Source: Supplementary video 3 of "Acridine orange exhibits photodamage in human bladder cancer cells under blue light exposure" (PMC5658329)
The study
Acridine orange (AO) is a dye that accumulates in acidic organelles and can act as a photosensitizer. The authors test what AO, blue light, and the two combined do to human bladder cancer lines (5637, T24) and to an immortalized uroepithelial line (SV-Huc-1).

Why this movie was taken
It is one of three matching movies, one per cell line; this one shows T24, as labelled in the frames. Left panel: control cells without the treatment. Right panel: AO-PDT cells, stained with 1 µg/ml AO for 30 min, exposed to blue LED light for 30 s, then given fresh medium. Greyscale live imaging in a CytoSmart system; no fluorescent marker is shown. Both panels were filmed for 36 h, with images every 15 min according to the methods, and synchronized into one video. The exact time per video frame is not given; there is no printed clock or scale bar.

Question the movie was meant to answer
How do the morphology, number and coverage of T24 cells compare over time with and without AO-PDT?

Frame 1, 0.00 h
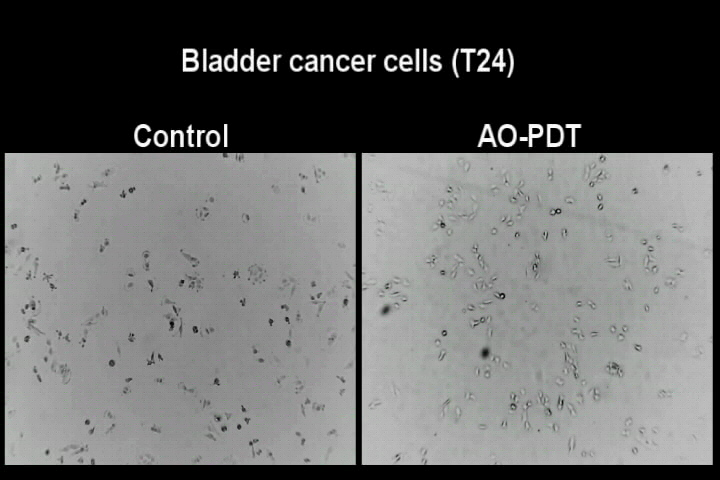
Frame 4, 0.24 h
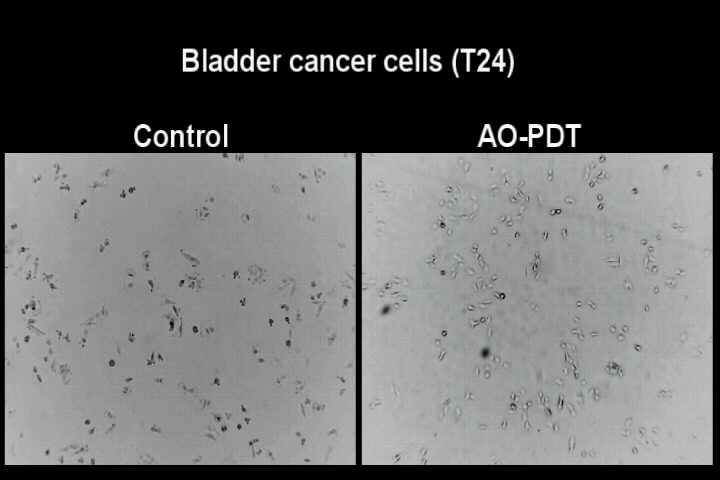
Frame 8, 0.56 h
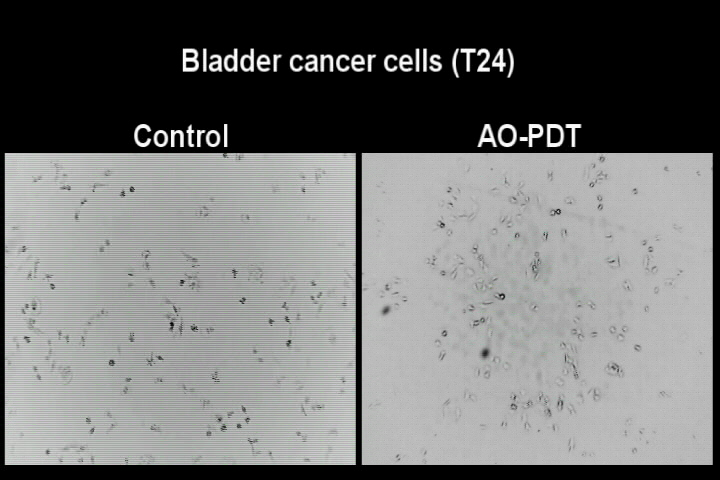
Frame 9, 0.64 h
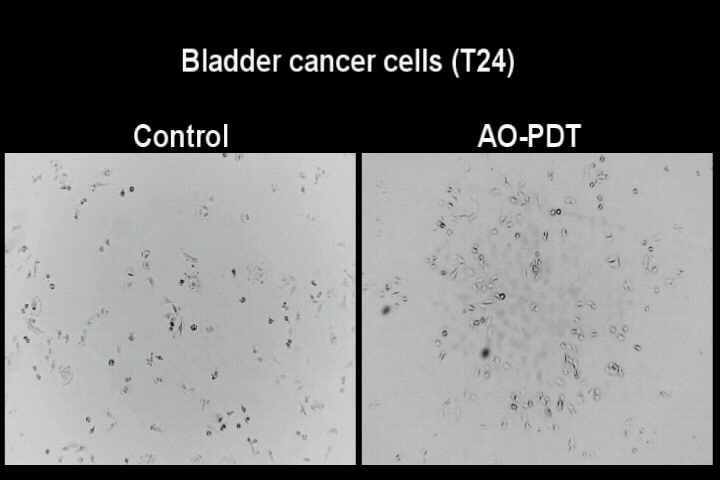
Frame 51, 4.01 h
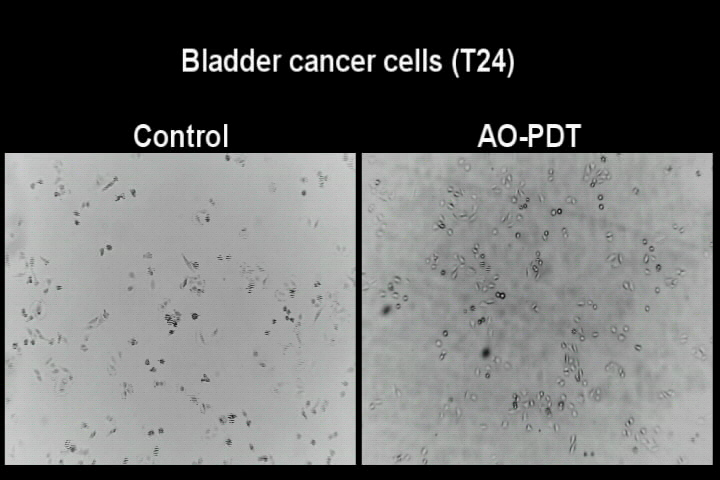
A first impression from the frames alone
Touching treated cells have opposite fates, and the partner already round at the start keeps a bright-centred ring for 36 h. In both doublets one member is already a round, strongly rimmed cell at 0 h and its neighbour is a paler oval. In the doublet near the chain, the neighbour rounds by about 3 h and becomes a dark body by about 12 h, while the initially round cell still has a bright centre near the end. In the upper doublet, the initially paler cell darkens only at about 28-31 h and the initially round one stays bright-centred. The partners touch and share medium and nearly the same light dose, so the difference probably lies in the cells. Cell-cycle stage, lysosome content or AO load at illumination might set the mode or timing of failure. Alternatively, the round cells were already dead, or sit higher and so look brighter. Some other initially round cells do darken, so this is a hypothesis from few cells, not a rule.

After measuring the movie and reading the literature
Touching treated cells darken hours apart
After dye-and-light treatment, many bladder cancer cells become bright-centred rings and later turn dark, each at its own time; two touching pairs do so about 20 and 7 hours apart, and being round at the start did not predict when.

What cannot be tested comes first: the movie has no death marker, focus stack, lineage or dye measurement, so why or how each cell fails is open. What can be tested is when it changes, and whether start shape predicts that. It does not, at the power available.

The two touching pairs are real, but the description needs correcting. In the pair near the chain, the pale partner rounds by about 3 h and darkens near 10.5 h. The initially round partner outlasts it by about 20 h, yet its bright centre fades over 28-34 h and it ends dark. In the upper pair both cells are already bright-centred rings at frame 1. The left switches at 28.6 h while its touching neighbour does not change in those frames; the right dims only in the last four frames. Three of four cells therefore reach the same state, and the fourth is undecided. 'Opposite fates' is better put as different times.

In the whole treated field, 73 of 84 rings followed from frame 80 stop being rings before 36 h and 11 last. At the same spot the centre falls from slightly brighter than background to clearly darker, usually within about half an hour where it could be timed (46 cells). My automatic label for the end state failed its control, since it also called most persistent rings dark, so the ring-to-dark sequence rests on the centre traces and the montages, and the 13% that persist may be a separate class.

Start shape: by eye, 32 round cells against 86 others, median 16.7 and 14.4 h, p=0.20. Automatically, 53 against 31, both 15.9 h, p=0.74. The first reader's refutation condition on shape is met, within these limits.

Against my reading: viability in the paper is already about 65% at 1 h, so some rings may be dead cells; one dark body looked ring-like again; and T24 and SV-Huc-1 controls contain a few rings. A suggestive result, that touching partners change together, appeared only in pairs I picked by hand and failed three automatic tests.

Other movies do not settle it: pairs were not scored in 5637 or SV-Huc-1. Figs. 2, 3, 5, 6, S1 and S2 give bulk or low-resolution data. Abrupt late collapse of single cells after acridine orange and blue light is already published (PMC8616321). What is left is a timing spread in one T24 field and a null result on start shape.

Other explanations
(1) Start roundness, e.g. mitosis, sets mode or timing: about 8%. For: A-round outlasts its partner by about 20 h, and the hand-read median is 2.3 h later. Against: p=0.20, 0.53, 0.74, 0.55. Small effects remain possible. (2) Focus or height explains the ring/dark difference: about 15%. For: no focus stack; at 570,202 one dark body looks ring-like again at f320-334 (by eye); backgrounds drift. Against: B-left switches while touching B-right does not change; strict ring-like signal returned near 0 of 73 ended rings, though that test missed the case seen by eye, so it is weak. Height change of a single cell remains possible. (3) Initially round cells already dead at 0 h: about 15% for single cells; untestable without a viability dye. Late darkening of 3 of the 3 flagged initially round cells (B-right only partly) shows a further change but not that they were alive. (4) Dark body arriving beside B-left (f259-262) triggers it: about 5%; collapse follows about 8 h later, one case. (5) Regional light or AO dose: about 10%; pair differences at 9.5-40 px are 4.8-8.5 h versus 7.5 h far apart, using automatic times known to misread some cells. (6) Two stable classes: about 20%; 11 of 84 rings persist.

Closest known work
Nearest: PMC8616321 (passages opened): single HeLa cells with acridine orange or a derivative under blue light lose attachment, shrink, bleb, then abruptly retract and take up PI. Same: AO, blue light, abrupt late event. Differs: continuous light, other line, no pairs or 36-h timing spread. PMC6303304 (opened): time to death varies with drug and cycle phase, sisters correlated; drug, leukaemia, lineage known. PMC5032677 (opened): interphase and mitotic HeLa cells die differently after a Ru photosensitiser; synchronised. PMC2062939 (opened): HT1197 bladder cells in G1 survive ALA-PDT better; population survival. PMC5256096, PMC4284736: abstract openings only. Left as new: only the timing spread in this T24 field and the null result for start shape.

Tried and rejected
First tracker merged the doublets. Dark-body onset map counted background texture as new bodies. Track-based times misread known cells (600,197: 134 versus about 201 by eye) and merged doublet B. Ring tracker did not separate the two cells of A or B. 'Dark body in 73 of 73' failed its control and is dropped; the stricter score also failed on 9 of 11 never-ending rings. Pair concordance not confirmed. Contact-triggered collapse: one case with an 8 h lag.

